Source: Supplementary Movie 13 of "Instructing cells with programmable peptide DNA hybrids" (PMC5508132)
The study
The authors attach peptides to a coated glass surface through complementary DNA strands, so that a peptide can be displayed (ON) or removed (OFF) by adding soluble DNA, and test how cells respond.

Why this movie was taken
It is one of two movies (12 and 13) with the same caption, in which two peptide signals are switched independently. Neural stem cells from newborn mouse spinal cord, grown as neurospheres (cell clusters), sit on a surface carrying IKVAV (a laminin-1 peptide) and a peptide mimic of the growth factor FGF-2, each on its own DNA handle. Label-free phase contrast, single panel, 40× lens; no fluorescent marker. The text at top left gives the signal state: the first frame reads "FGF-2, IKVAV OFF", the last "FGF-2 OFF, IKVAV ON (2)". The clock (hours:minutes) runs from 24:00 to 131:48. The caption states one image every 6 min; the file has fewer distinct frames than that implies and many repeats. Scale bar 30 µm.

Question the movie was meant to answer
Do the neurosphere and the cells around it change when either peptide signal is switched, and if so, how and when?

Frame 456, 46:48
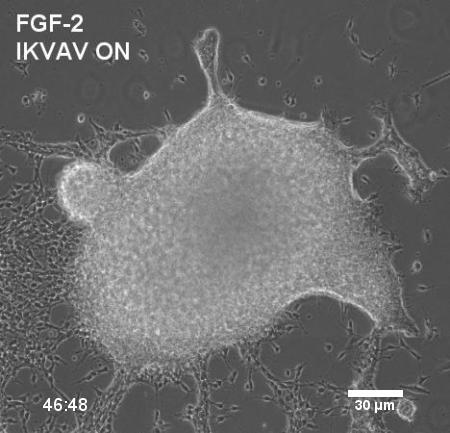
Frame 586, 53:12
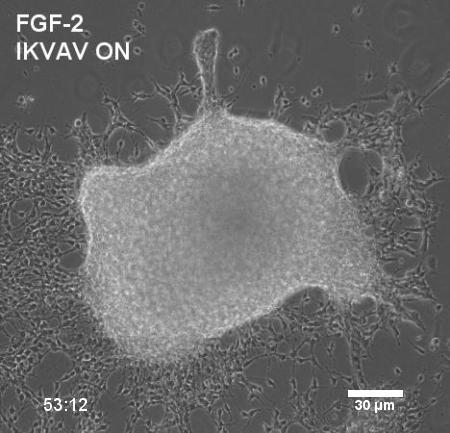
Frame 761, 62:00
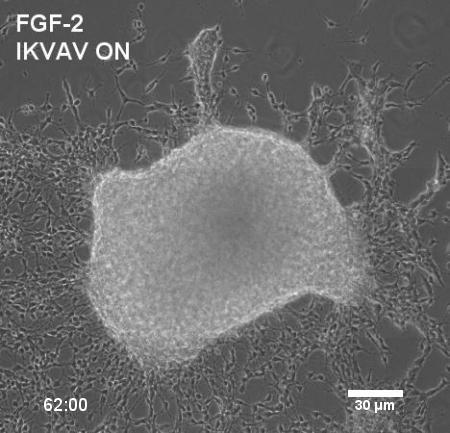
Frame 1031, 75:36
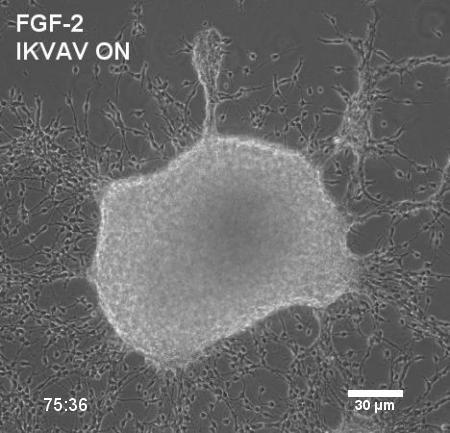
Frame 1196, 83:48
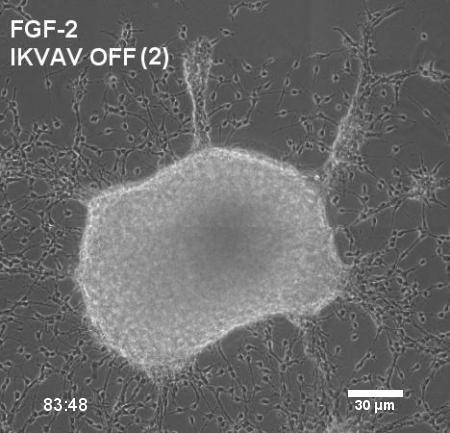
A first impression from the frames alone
The same IKVAV ON state is followed by opposite behaviour of the mass: it tightens the first time and wets the surface the second time. Seen: after the first ON (46:48) cells leave the rim, but the mass keeps a sharp, smooth edge and its footprint falls by about a quarter up to 83:36. After the second ON (106:24) the whole rim roughens from about 112:00 and the footprint grows by more than a fifth between 112:48 and 118:48. Established: aggregate spreading depends on the balance of substrate adhesion, cell-cell cohesion and cortical tension. Inference: IKVAV state alone does not set the outcome, so the aggregate may carry a history such as weakened cohesion, differentiation, secreted matrix or compaction during the OFF period. Loss of FGF-2 is not required, because by the notes a companion IKVAV-only sphere does the same. Age and viability are not separated from switching history.

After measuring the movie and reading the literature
Same signal, opposite response of the cell cluster
In all three films that switch an adhesive peptide on twice under neural stem cell clusters, the cluster body shrank after the first labelled switch-on but spread outwards within hours of the second, about 60 hours later; why it changed is untested.

Not tested first: no sphere was given its first IKVAV late, none was filmed on constant IKVAV to 110 h, there is no sham rinse, and viability, height and cohesion were not measured at the second ON. The cause of the reversal is therefore open.

The reversal itself is real. In Movie 13 cells leave the rim after the first labelled ON, yet the mass loses 27% of its footprint by 83:36. After the second ON it spreads, gaining 23% between 112:48 and 118:48. Tissue inside the rim flows inward in the first phase and outward in the last. The core darkens and then lightens, which suggests thickening and thinning.

It occurs in 3 of 3 movies with two labelled ON periods. First-ON area rates are -0.6 to -0.7 %/h, second-ON rates +2.5 to +4.1 %/h. One of the three, Movie 10, is labelled IKVAV only, so the paper's cause for the late migration, FGF-2 removal, is not required there. The three switch at identical file frames and may be one run.

Some measurements limit this. Contraction is not a response to ON, since it continues in OFF(2); in Movie 10 it is absent early in the first ON. Area jumps at switches, up to 14%, and a satellite sphere moves and fuses between neighbouring frames, so the clock probably hides handling time or refocusing. Internal correlation drops partly at the switch itself.

The labelled ONs are also not first and second exposures: both signals were shown before the movie starts. One fresh sphere on constant IKVAV spreads by 17-25 h, although the paper's still images flatten only by 72 h. Wetting is thus not peculiar to repeated exposure.

Growth begins 2.8-4.8 h after the switch in all three, at different labelled ages, and never before it. I infer that the switch triggers spreading in a sphere made permissive by time, differentiation or matrix; the paper finds laminin raised when IKVAV is removed. A true memory of cycles is possible, about 20%. Handling and cell death remain at about 12% each.

The paper partly shows this: Fig 4h has a diffuse centre only in the last state, and Supplementary Fig 17c divides area by the inner sphere, hiding mass size. The nearest other papers opened concern neurosphere spreading on fixed surfaces and wetting by fluidised spheroids.

Decisive test: sister spheres of equal age given IKVAV late, with and without earlier cycles, plus a sham rinse and a viability stain.

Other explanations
Shares with the best reading (60%) sum to 100%.
1. Rinse, fresh medium or leftover DNA rather than IKVAV: 12%. For: area steps at switches; no sham. Against: the two earlier switches in each movie were not followed by such spreading.
2. Dying or loosening sphere: 12%. For: cells around the mass look smaller and rounder; survival lower in IKVAV OFF (Fig 4f); internal correlation falls; viability reported only to 3 days. Against: outward flow, no lysis seen, and in Movie 13 some cells with processes change position between frames (by eye, not tracked). Not tested by any stain.
3. Culture age alone, with no switch: 8%. Against: no growth before the switch in 3 of 3, different labelled onset ages. For: one run possible; constant IKVAV flat at 72 h in Supp Fig 14.
4. FGF-2 removal as sole cause (the paper's reading): 5%. Against: Movie 10 (1 of 1 without an FGF-2 label). It may add to the effect in Movies 12 and 13.
5. Refocus or threshold artefact: 3%. It may explain the steps at switches, not the slow trends or the flow.
Secreted laminin, higher when IKVAV is removed (Fig 4i), is one possible mechanism within the best reading, not a separate rival; untested here.

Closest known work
Nearest: PMC5508132 (source, opened): same spheres; shows the late spread (Fig 4h) and reads it as migration after FGF-2 OFF. Left as new: mass area and flow over time, opposite sign in 3 of 3 movies, and the same reversal in the IKVAV-only movie.
PMC8340405 (opened, passages): neurosphere spreading area on fixed chemistries and laminin at 3, 5 and 7 days; same readout, no switching.
PMC12442610 (opened, passages): RAB5A-fluidised breast cancer spheroids soften and wet matrix more; same kind of transition, different cells and cause, no repeated ligand.
PMC11285874 and PMC11696905 (openings only, not opened): flows, contractility and cohesion in spreading aggregates.
Eight searches of openly licensed titles and abstracts found no report of opposite mass responses to one repeated ligand; this is a limited search.

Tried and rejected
A block-matching flow run gave no output and was replaced by optical flow with a synthetic control. A first area run on the companion movies gave no output and was repeated. Perimeter shape factor was noisy and not used as evidence. Outer-ring flow is mixed and was not used as a measure of migration. Movie 12 areas before about frame 337 are not comparable because its two spheres merge in the mask there; first-OFF growth rates in Movies 13 and 12 are likewise affected by fusion. Physical areas are not given because scale bars disagree across movies with the stated lenses. The first version of this report gave onset at about 112 h in Movies 12/13 and nine searches; the measured minima are at 110-111 h and the searches were eight.

